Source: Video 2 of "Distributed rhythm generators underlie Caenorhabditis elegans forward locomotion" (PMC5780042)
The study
The authors use targeted light and lesions in C. elegans to ask where in the motor circuit the rhythm of forward bending is generated, and whether there is one generator or more.

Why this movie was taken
It tests interrupting motor coupling between head and tail. Single adult worms swim in 17% dextran in a thin chamber, in dark field (worm bright, no fluorescent marker shown). Four clips play in turn, labelled "Part 1 of 4" to "Part 4 of 4". Going by the caption and text, they should be green-light (532 nm) inhibition of neck body wall muscles (Pmyo-3::NpHR; 25-45% of body length from the head), neck cholinergic neurons (Punc-17::NpHR) and neck B-type motor neurons (Pacr-5::Arch), then a worm whose mid-body muscles were lesioned beforehand with miniSOG; this order is inferred. "DLP OFF" presumably means the targeting light is off. Frame number and time in seconds are printed; each clip appears to have its own clock. No scale bar is visible in the frames supplied.

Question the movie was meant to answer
How do the head and the tail each bend before and during inhibition of the neck, and after a mid-body muscle lesion?

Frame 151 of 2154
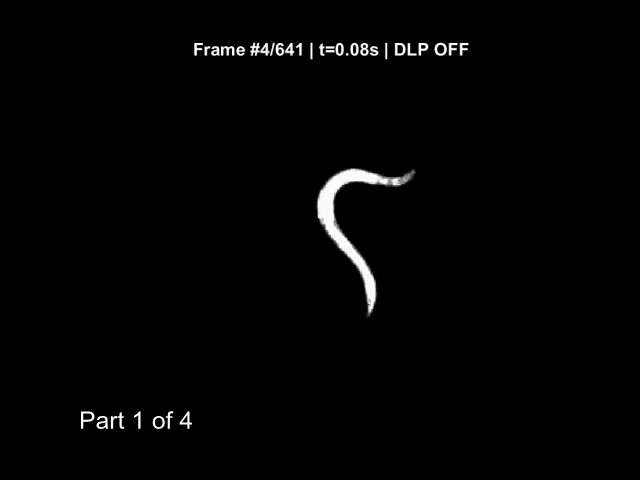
The worm is in its unperturbed state, with the targeting light off at 0.08 s, and its motor system holds bends of alternating direction along the body. One deep bend occupies the anterior half, including roughly the neck region to be inhibited, with opposite, shallower bends toward the head and the tail. The head is probably the dimmer, patchy end, where the pharynx scatters less light than the granule-filled intestine; the direction of wave travel should confirm this.

Each bend comes from body wall muscle shortening on one side while the opposite side relaxes. In C. elegans, cholinergic motor neurons excite muscle, and GABAergic D-type neurons inhibit the opposing side. B-type cholinergic neurons drive forward movement and are thought to sense bending just anterior to them, so that each segment follows the one ahead and waves run from head to tail.

This first clip presumably silences neck muscle with NpHR, a light-driven chloride pump that hyperpolarizes the cells. If the tail needs bends passed mechanically through the neck, its rhythm should fail; if posterior circuits generate their own rhythm, or receive it neurally, the tail could keep bending. One posture cannot show rhythm, frequency or head-tail coordination, so this frame serves only as a baseline.

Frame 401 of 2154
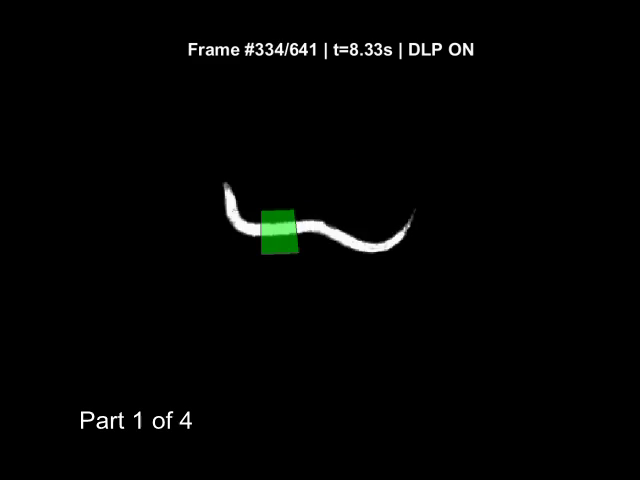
With its neck muscle silenced, the worm bends at two speeds: its head slowly, its tail fast. Until the light comes on at about 4.1 s, one wave runs from head to tail at about 1.2 Hz. The neck then loses its bend by about 4.6 s, and its later bends are less than half as large as before. If this is the Pmyo-3::NpHR clip, hyperpolarized muscle has probably lost active tension. The target's position confirms the earlier guess about which end is the head.

The posterior body first holds its last bend, then relaxes until it is nearly straight at about 5.3–5.6 s. From about 5.7 s it alternates again, with shallower bends that recur about every half second and travel toward the tail tip. The head meanwhile makes deep, slow swings, bending to the same side only at about 5.5 and 7.3 s, so the tail completes about three cycles for one of the head's.

A tail that outpaces the head cannot simply be copying head bends passed through the neck. A posterior rhythm generator fits best, perhaps kept active by descending neural drive. The slight residual neck curvature could still exert some influence.

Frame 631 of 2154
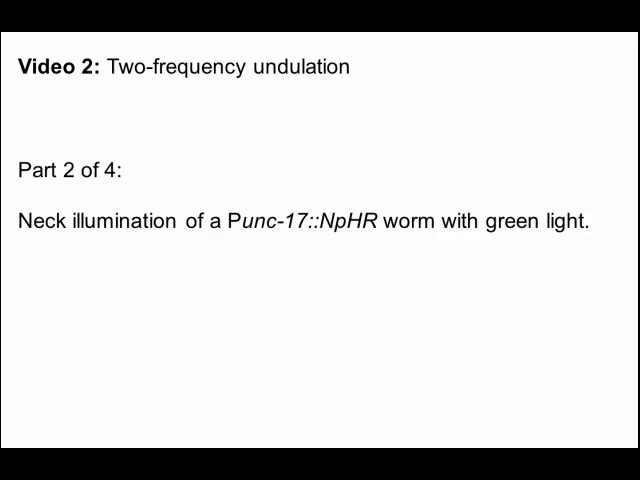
The worm's head and tail keep separate rhythms while its neck muscles stay inhibited, then rejoin in one body-wide wave after the light goes off. Between 8.33 and 10.88 s the head makes only about one slow swing to the opposite side and back, while the tail bends back and forth about five times with the neck only slightly curved. Across the lit period the head cycles at about 0.4 Hz and the tail at about 1.8 Hz, faster than the 1.2 Hz both had before. This matches the authors' label "two-frequency undulation". A weaker slow component at the head's rate also appears in the tail, so some coupling probably survives.

The light goes off at about 12 s. Deep bends cross the neck again by about 12.6 s, and head and tail then share a rhythm of about 1.25 Hz that travels toward the tail. NpHR pumping probably stopped and muscle regained tension, so the inhibition is reversible.

The next card names Punc-17::NpHR, supporting the inferred clip order. It will silence cholinergic neurons, testing neural as well as mechanical coupling.

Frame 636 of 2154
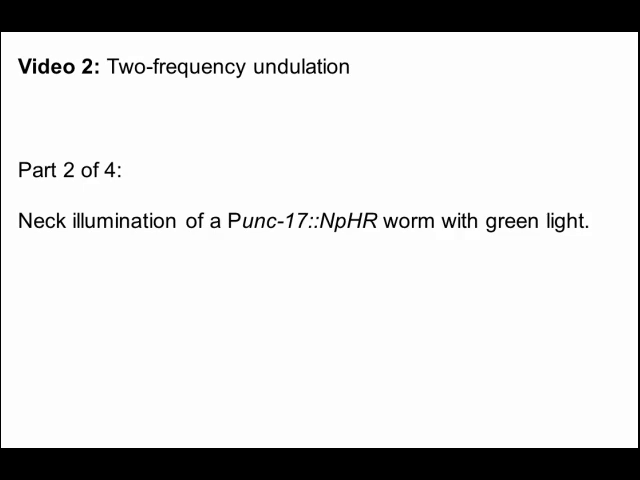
No worm is in view during this interval: the same title card stays up, so there is no new evidence about head or tail bending.

The card specifies the next perturbation. *unc-17* encodes the transporter that loads acetylcholine into synaptic vesicles, so its promoter should put NpHR in cholinergic neurons generally, with the light confining inhibition to the neck. Neck muscle would then lose excitatory drive rather than being hyperpolarized directly. Cholinergic processes crossing the lit region, probably including those of the AVB premotor interneurons that promote forward movement, could also be affected. If the tail keeps bending while the neck is slack, a relay through neck motor neurons becomes less likely. If the tail stops, the result would be ambiguous, because descending drive might also have been reduced.

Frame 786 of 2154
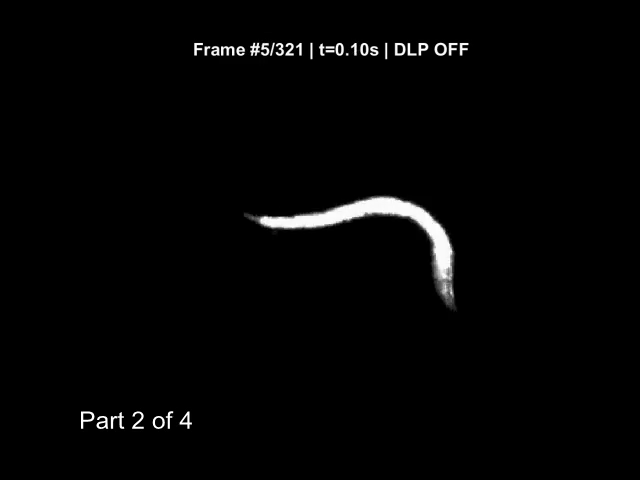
With neck cholinergic neurons not yet inhibited, this new worm's motor system is bending the neck strongly: at 0.10 s on the clip's own clock, with the targeting light off, one deep bend runs from behind the head to about mid-body. The posterior body carries a much shallower bend the other way. The dim, patchy end is probably the head, with the pharynx ahead of the densely scattering intestine, and the thin tapering end the tail.

The cholinergic motor neurons are probably exciting muscle on the inner side of the neck bend, while D-type neurons inhibit the outer side. That makes this a useful baseline: if the light removes the excitation, the neck should flatten as it did under direct muscle inhibition. The shallow posterior bend may be one phase of a travelling wave or its normal decline toward the tail; a single posture cannot separate these or show rhythm, so it does not yet test whether the tail can oscillate without neck neurons.

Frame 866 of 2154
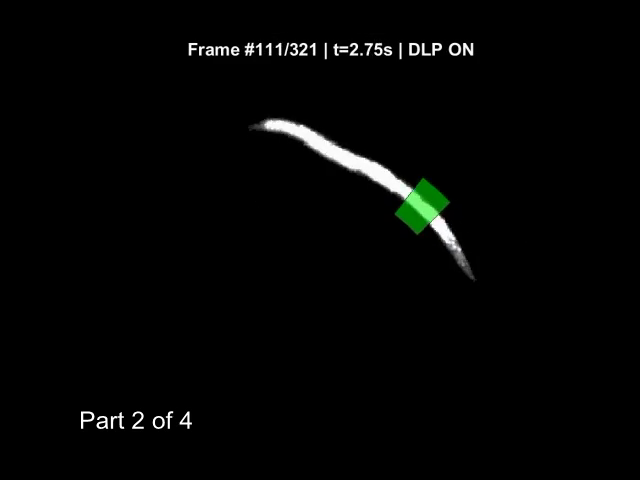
The worm first drives full-body undulation, then loses strong bending through the neck once its cholinergic neurons are targeted. With the light off, one wave runs from head to tail at about 1.7 Hz, so the shallow tail bend noted at 0.10 s was one phase of an ongoing rhythm.

The light comes on at about 2 s, and the neck is nearly straight from about 2.3 s through 2.75 s, much as under direct muscle inhibition. NpHR has probably hyperpolarized the neck's cholinergic motor neurons, depriving its muscle of acetylcholine. The head stalls in a shallow curve, although it lies ahead of the lit zone, so its own rhythm may depend on the neck or its neurons may also be affected. The mid-body beyond the lit zone is flatter too, perhaps because the bend is no longer being relayed or descending drive is reduced.

The tail nevertheless bends one way at 2.37 s and the opposite way by about 2.65 s while the head stays nearly still. So soon after light onset, this could be the last wave that had already passed the neck; continued reversals would be needed to show sustained posterior rhythm.

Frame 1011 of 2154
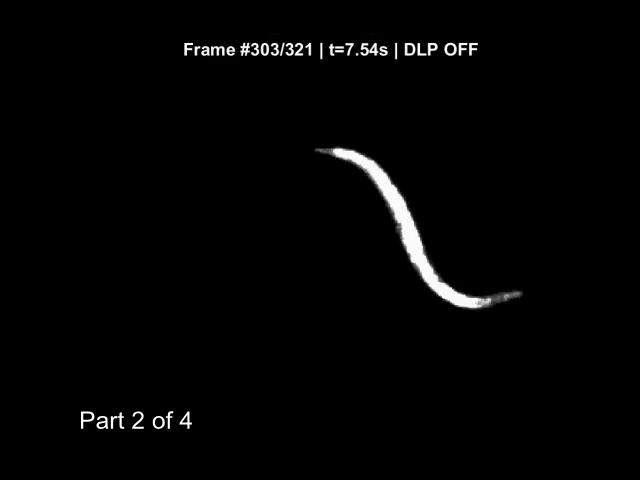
The posterior motor circuit keeps producing alternating bends, faster than the head, while neck cholinergic neurons are inhibited. The tail bends toward the same side roughly every 0.4 s, about 2.3 Hz, while the head swings slowly, at about 0.9 Hz. These bends come too late to be just the last wave that had already passed the neck, and their pace differs from both the head's and the 1.7 Hz shared before. The tail also carries a component at the head's rate, so the two ends are probably not fully uncoupled.

The neck stays comparatively straight, and mid-body bending is less than half its earlier size. The head bends one way at 3.54 s and deeply the other way at 5.97 s. Large neck bends, and probably normal neck motor neuron output, therefore seem unnecessary for posterior bending. A posterior generator fits, but residual neck curvature or descending signals from incompletely silenced neurons could still contribute.

With the light off from about 6 s, full-depth waves cross the neck again within about 0.3 s, and head and tail return to one rhythm of about 1.6 Hz, so cholinergic drive has probably recovered.

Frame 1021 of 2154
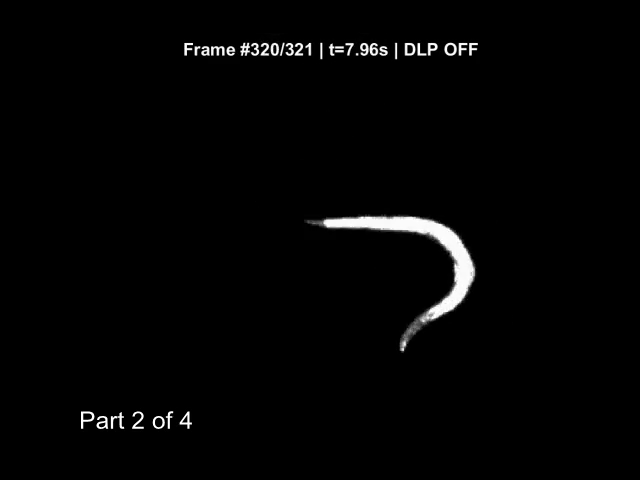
With the light off, the motor system sends complete bending waves from head to tail, so coupling through the neck has recovered. The bend just behind the head at 7.54 s reaches mid-body by 7.71 s and the posterior by 7.84 s, and has largely run off the straightened tail by 7.96 s. Behind it, an opposite bend starts at the head at 7.71 s and deepens through the neck and into mid-body, while the head tip begins to curve back again. This direction of travel confirms which end is the head.

Neck cholinergic neurons are probably releasing acetylcholine again, letting muscle contract as each bend arrives, with B-type neurons thought to help relay it backward. The head repeats its bend about every 0.6 s, in keeping with the shared rhythm of about 1.6 Hz since release and close to the 1.7 Hz before the light, so the tail has given up its faster pace now that it is coupled to the head again.

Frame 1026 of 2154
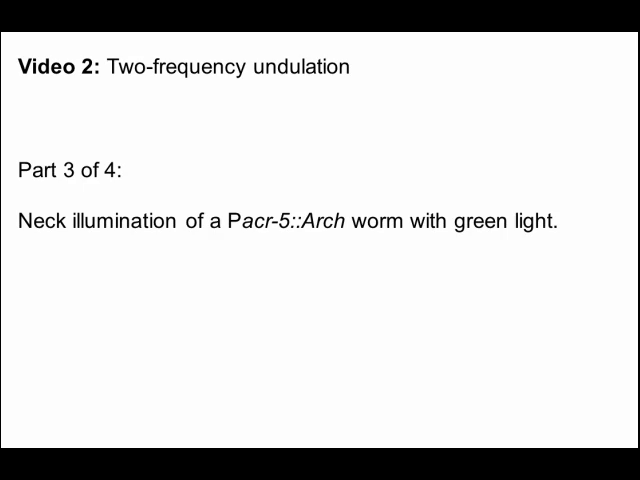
No worm is in view once the second clip ends, so this interval adds nothing about head or tail bending. The card confirms the inferred order: the next worm carries Arch under the *acr-5* promoter, with green light on the neck.

Arch is a light-driven pump that moves protons out of the cell and hyperpolarizes it. The *acr-5* promoter is used to target B-type motor neurons, though it is also active in some other neurons. This is narrower than silencing cholinergic neurons generally: neck A- and AS-type neurons should stay excitable, and descending AVB axons are probably spared direct inhibition, although AVB is electrically coupled to B-type neurons. The neck may therefore flatten less completely. If the tail keeps alternating with the neck flattened, relay through neck B-type neurons becomes less likely to be essential, but intact AVB drive could still support tail bending.

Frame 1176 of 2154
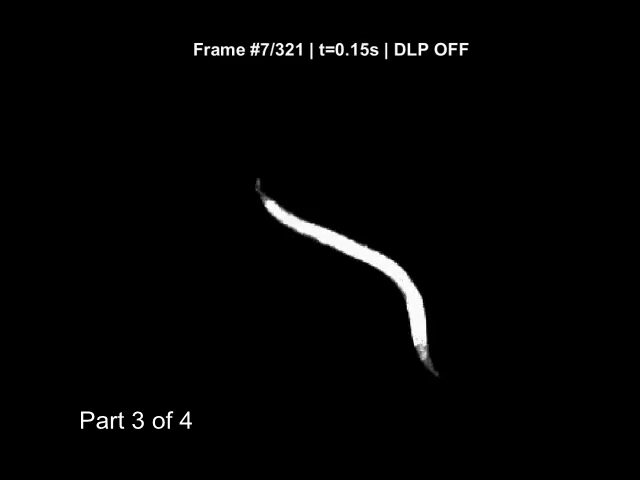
Before its neck B-type neurons are inhibited, the third worm holds its deepest bend through what is probably the neck, with opposite bends in the head and posterior body. The broader end, with its dim, patchy pharynx-like region, is probably the head, and the thin end the tail, though wave travel must confirm this.

The alternating bends at 0.15 s, with the targeting light off, fit a wave along the body: cholinergic neurons, probably including B-type cells, excite muscle on the inner side of each bend while D-type neurons inhibit the opposite side. The nearly straight mid-body is likely the transition between opposite bends, not a loss of muscle drive.

Neck flattening after light onset would therefore be easy to recognize, and incomplete flattening would fit A- and AS-type neurons continuing to excite neck muscle. This single posture shows neither rhythm nor frequency, so it serves only as a baseline.

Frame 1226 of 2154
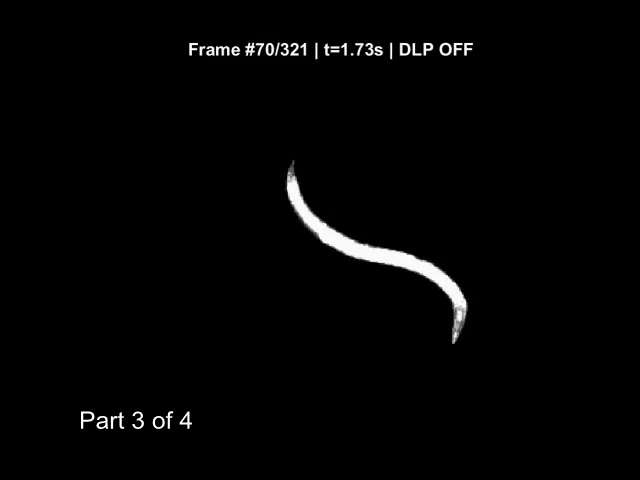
With its neck B-type neurons not yet inhibited, the third worm's motor system runs a regular body-wide rhythm. The neck bend reverses about every 0.28 s, from 0.15 s through 1.73 s, while the posterior body bends the opposite way and alternates with it. Head, neck and tail all cycle at about 1.8 Hz, close to the second worm's rate with the light off.

The small opposite curve at the head tip at 0.15 s grows into the deep neck bend at 0.40 s, as the earlier neck bend passes to the posterior. Each bend appears first at the patchy end and later at the thin end, which confirms the head and shows forward-type waves. Cholinergic excitation of alternating muscle sides, relayed backward at least partly by B-type neurons, would produce this.

Head and tail now share one frequency; after light onset, a tail rhythm departing from the head's would indicate that they can oscillate separately.

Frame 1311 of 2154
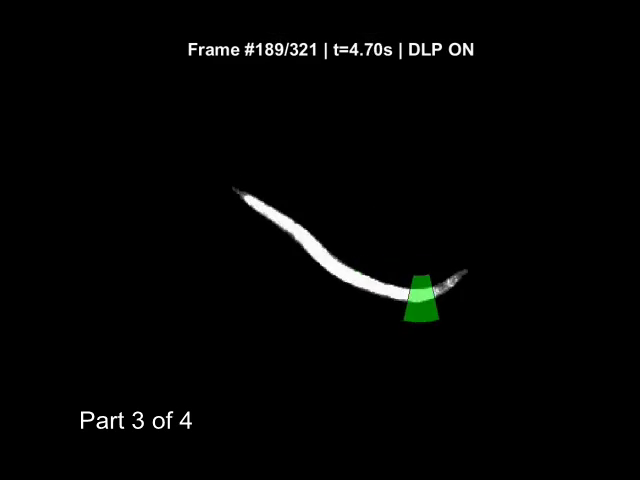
Inhibiting the neck's B-type neurons shrinks and slows head and neck bending, while the posterior body stays curved toward one side and flexes more weakly. By 2.27 s, with the light on, the deep anterior bend of 1.73 s has given way to a nearly straight neck and a shallow head curve. The neck still oscillates, by more than half its earlier amount, so Arch reduces its drive without abolishing it, perhaps because A- and AS-type neurons still excite muscle.

The head repeats its bend about every 0.7 s, roughly 1.5 Hz, at about 2.6, 3.4, 4.0 and 4.7 s. The tail repeatedly curls and nearly straightens instead of swinging fully to both sides, and near 3.0, 3.4 and 3.8 s its curls come only 0.4 s apart, inserting an extra beat within one head cycle. This suggests weakened head-tail coupling and a posterior circuit able to set its own pace, though less clearly than in the first two worms.

The target beside the pharynx end lies at about 16–25% of body length, nearer the head than 25–45%, so that range does not apply here. Some neurons that help bend the head may therefore be lit too.

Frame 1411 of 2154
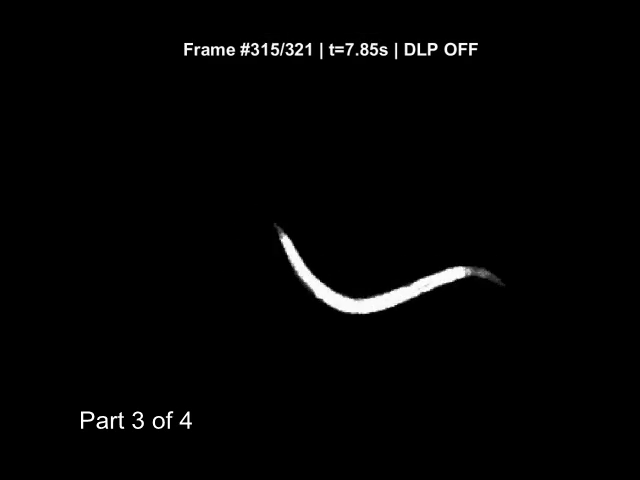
Late in the illumination the third worm's head and tail flex together again, and full-depth waves return after release. The head bends one way at about 4.7 and 5.2 s and the other way at about 5.1 and 5.6 s. The tail curls most at about 5.0 and 5.5 s, each time when the head is bent the opposite way, and nearly straightens or slightly reverses at 4.7 and 5.9 s. This is roughly the baseline relation, so the extra tail beats seen earlier have given way to nearly one tail bend per head bend. Coupling through the neck therefore seems weakened but not abolished by inhibiting B-type neurons there; residual B-type activity, other motor neurons or the still-moving neck could carry it.

The light goes off at about 5.9–6.0 s, and by about 6.5 s the posterior body swings to both sides again. Arch has probably stopped pumping, letting B-type neurons excite muscle. From then to 7.85 s, bends travel from head to tail at about 1.8 Hz, the pace before the light, so the inhibition is reversible.

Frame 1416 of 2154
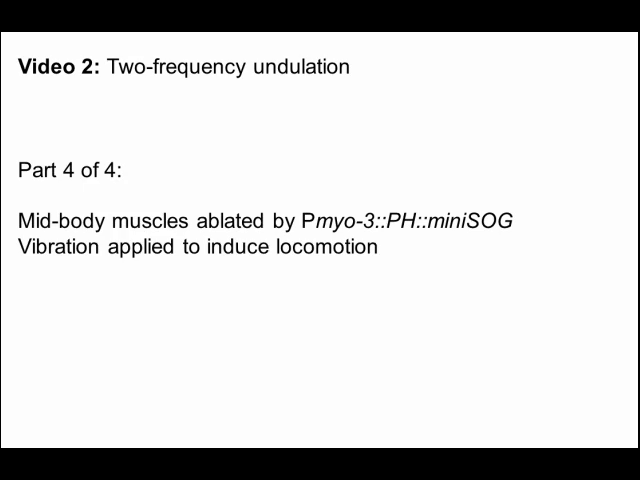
No worm is in view after the third clip ends, so this interval adds nothing about head or tail bending. The card confirms the last of the inferred clip order: the next worm's mid-body muscles have been ablated.

MiniSOG is a flavin-binding protein that makes singlet oxygen under blue light. Its PH domain anchors it to the plasma membrane, so illuminated muscle cells are damaged and die. Unlike NpHR or Arch, this cannot be reversed, so the worm will show no intact state for comparison. Ventral cord neurons do not express miniSOG and should mostly survive, leaving descending signals such as AVB's probably intact. If the mid-body stays slack while the tail alternates, active mid-body bending is not needed to relay the rhythm, though passive tissue could still transmit some movement.

Vibration probably excites touch receptor neurons, which engage premotor interneurons. The lesioned worm may move little on its own, and any tail rhythm will be an evoked one.

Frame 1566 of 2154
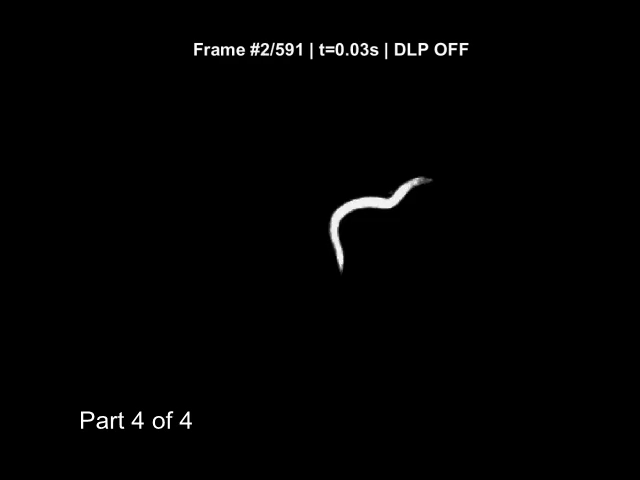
In the worm with ablated mid-body muscle, the body is bent both in front of and behind a flatter stretch. The patchy, pharynx-like end is probably the head. Behind it the body turns sharply about a third of the way back, then runs in a shallow curve into a deep opposite bend in the posterior half, with a fairly straight tail.

The sharp turn looks more abrupt than the smooth bends of the earlier worms. It may mark the front edge of the lesion, where working muscle meets tissue that folds passively, but the lesion's limits are not marked and this could be one phase of a wave. The posterior bend suggests that surviving muscle there is being excited, although a slack body could also rest in this shape.

The targeting light is off at 0.03 s because the damage was done beforehand, so there will be no release to compare. Whether vibration has begun is not shown. One posture reveals neither rhythm nor head-tail coordination; repeated tail reversals with a mid-body that stays flat would be the useful evidence.

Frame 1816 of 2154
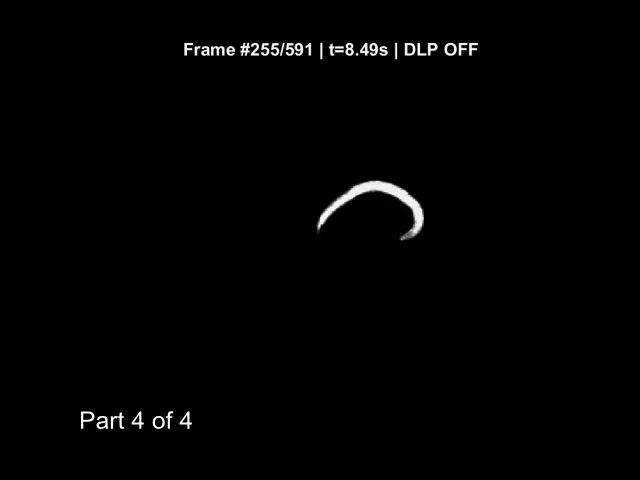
In the worm with ablated mid-body muscle, head and tail bend on very different clocks: the head makes about one slow cycle while the tail flexes about once a second. The head is curled one way until about 3 s, the other way from 3.1 to 6.4 s, and back again through 8.49 s. A sharp turn behind it follows on either side, which fits a hinge between working muscle and the lesion.

The tail curls and uncurls about eight times in the same period, at roughly 0.9 Hz, with each bend travelling toward the tail tip. Mostly it swings between a deep curl and nearly straight, but near 4.7 and 5.9 s it bends clearly to the opposite side, while the head is bent away from the mid-body's curve. Repeated bends that travel are hard to explain by passive recoil, so surviving posterior neurons are probably exciting muscle rhythmically.

The mid-body curves toward the same side throughout, varying only in depth, so rather than lying flat as I expected, the lesioned stretch probably holds a passive or one-sided curve. It passes on no alternating bend, which favours a posterior rhythm generator.

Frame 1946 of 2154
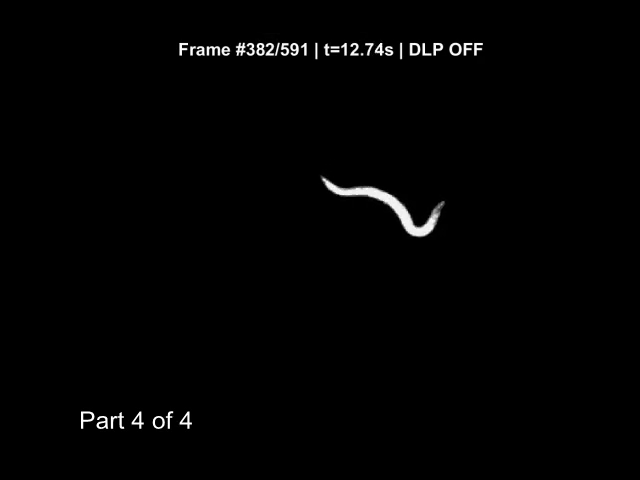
The posterior motor circuit bends the tail about once a second while the head makes one slow reversal, the same separation of clocks seen earlier in this lesioned worm. The head is curled at 9.16 s, unwinding at 9.83 s and bent the other way by 10.60 s, then keeps a similar deep bend behind it through 12.74 s without swinging back. The tail meanwhile completes about four cycles. While the head is curled with the mid-body, the tail only curls and uncurls on that side; once the head has reversed, the tail also swings clearly to the opposite side, near 11.2 s and 12.3–12.7 s, returning in between.

The mid-body still curves only toward its usual side, so it passes on no visible alternating bend. Posterior bends nevertheless travel toward the tail tip. Surviving posterior motor neurons are probably exciting their muscle rhythmically, which fits a posterior generator, perhaps driven by tonic descending input from AVB. The shift in the tail's swing when the head reverses suggests that the head still biases the tail, even though it does not set its pace.

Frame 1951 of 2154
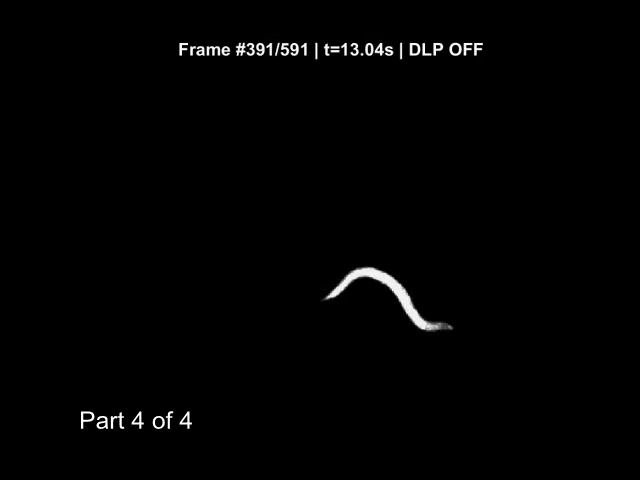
The posterior motor circuit swings the tail from one side to the other within 0.3 s, while the lesioned mid-body keeps its usual curve. The opposite bend near the tail is shallower and closer to the tip at 12.87 s, and by 13.04 s the posterior curves the same way as the mid-body. The old bend thus runs off the tail in the forward-locomotion direction, as one more beat of the tail's rhythm of about 1 Hz. Surviving posterior neurons are probably relaxing one muscle side as the other contracts, even though no alternating bend is visible in the mid-body.

The bend behind the head, held for about two seconds, opens slightly by 12.87 s and is mostly unwound by 13.04 s. This is much faster than the head's earlier slow reversals, and it follows an abrupt displacement of the whole worm by about half a body length at about 12.8 s, too fast for swimming. A mechanical disturbance, possibly the vibration, may have opened the hinge passively or triggered a response, so this unwinding is poor evidence about the head's own rhythm. The tail's swing fits its existing beat.

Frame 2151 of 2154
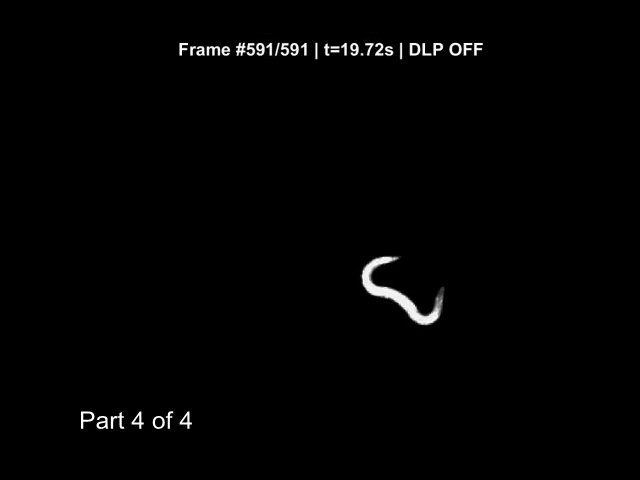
The lesioned worm's posterior circuit keeps bending the tail at about 1.1 Hz while its head completes only about one slow alternation, so the two clocks stay separate to the end of the clip. The head turns from one side to the other at about 13.5 s and back at about 17.5 s. Over the same time the tail completes about six cycles. Until about 17 s, while the head is curled with the mid-body, the tail mostly curls and uncurls toward that side. As the head reverses, the tail swings to the opposite side at about 17.4 and 18.3 s, returning in between, and is bent deeply that way by 19.72 s.

The centre of the tail's swing thus follows the side to which the head is bent, as it did in the two earlier head reversals, although its beat does not follow the head's. The mid-body always curves one way, and its depth does not consistently follow either end, so passive bending there is an unlikely route. Descending neural signals could bias the tail; whole-body mechanics or chance are also possible, with so few head cycles. The lesion supports a posterior generator that is free in pace but not fully independent of the head.

